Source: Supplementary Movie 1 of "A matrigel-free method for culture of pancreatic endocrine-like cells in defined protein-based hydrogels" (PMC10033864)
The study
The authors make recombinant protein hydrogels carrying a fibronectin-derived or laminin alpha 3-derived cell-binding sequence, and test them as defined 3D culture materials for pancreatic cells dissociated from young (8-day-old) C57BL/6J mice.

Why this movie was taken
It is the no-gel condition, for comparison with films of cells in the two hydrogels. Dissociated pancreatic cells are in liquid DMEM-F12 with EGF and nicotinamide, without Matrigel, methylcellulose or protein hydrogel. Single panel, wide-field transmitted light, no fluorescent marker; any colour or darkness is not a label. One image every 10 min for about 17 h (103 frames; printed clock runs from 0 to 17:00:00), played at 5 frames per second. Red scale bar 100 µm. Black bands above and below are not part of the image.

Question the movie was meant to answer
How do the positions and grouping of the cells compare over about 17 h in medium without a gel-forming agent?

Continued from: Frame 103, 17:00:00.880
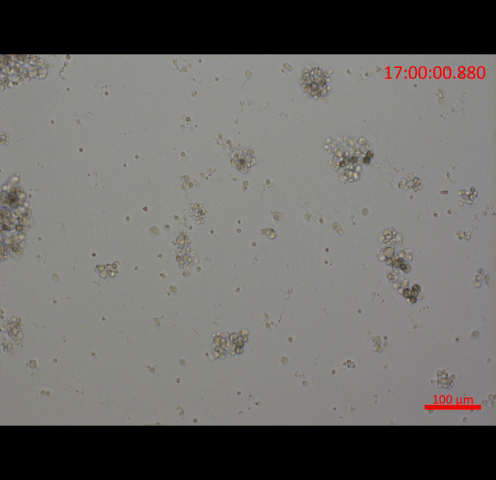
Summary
Dissociated pancreatic cells in liquid medium behaved largely as adhesive particles, free to move because no gel held them. Flow, perhaps convection, dominated at first: during the first hour the compact upper-left cluster travelled about 90 µm while many loose cells drifted the same way. This shared motion weakened by about 1:40 and had largely faded by 3:10. Groups then kept folding, turning and moving in differing directions, often farther than nearby singles. Pulling through cell contacts is a plausible cause, but eddies were never excluded. One small cell near the far-right group did appear to crawl, from 13:00 to 15:40.

Contacts bore turning without locking cells in place. The bottom union formed by 4:00 and lasted to 17:00, and the right-hand union formed by 6:30 after an earlier touch had failed. The far-left chain thickened into a broad aggregate between about 12:20 and 16:20, while other joins reopened. Cadherins probably mediate the sticking, since E-cadherin is needed for pancreatic adherens junctions (PMC6128895). Cells stayed distinct and mostly round; only one small pale group clearly tightened, and no epithelial spreading was evident. Meanwhile many dark cells paled, some by probable rupture.

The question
Positions changed strongly, mostly by shared drift in the first 1–2 hours (0 to 1:00 frames) and then by local, differently directed movements. Grouping changed moderately: several neighbouring groups joined into loose aggregates (bottom row at 4:20, right-hand and far-left aggregates at 9:40 and 17:00), but others separated. The four largest objects covered roughly 2,200–3,300 µm² each at the start and 2,200–5,700 µm² at the end, and objects above 1,000 µm² fell from 12 to 7. Single-cell-sized objects stayed near 70, and no single large aggregate formed.

The movie answers the descriptive question fairly clearly for large groups but only partly overall. Singles are hard to follow, groups enter and cross the field edge, and depth overlap can mimic contact. In the companion films in the laminin-type and fibronectin-type gels, most cells keep their places for 17 hours and groups do not grow. The contrast supports holding by a gel as what prevents meeting, but does not separate a mechanical effect from the adhesion ligands.

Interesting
1. Dark cells become fewer. The upper cluster and compact neighbour hold several at 9:40 but look mostly pale at 17:00, and single dark cells turn abruptly pale and leave ghosts at 8:40–9:30 and 16:40–17:00. Strongly dark area falls to about 28% of its starting value, though cells entering and leaving the field affect this. Stationary cells in both gel films pale too, to below 10%, so neither rolling nor aggregation is needed. Rupture is likely for the abrupt cases; slow cases may be acinar cells losing granules. In human exocrine cells in suspension, acinar enzymes decline over days (PMC6411888). Test with propidium iodide, amylase staining and released-amylase assays.

2. Dark and pale cells often occupy separate parts of one group, as in the dark cap at 4:20 and dark chain at 9:40. This could reflect cell types with different adhesion, or fragments that joined without mixing; because dark cells can become pale, darkness is not a stable identity. Confidence is low to moderate. Test with lineage reporters, E-cadherin staining and mixing of sorted cells.

3. Late in the film, groups outpace nearby singles and reverse direction, which suggests cell-made pulling, with low confidence. The one crawling cell changes shape as it moves, unlike the groups, and may be a leukocyte (low to moderate confidence). Test by adding tracer beads to map flow, comparing blebbistatin with cadherin-blocking antibody, and staining CD45.

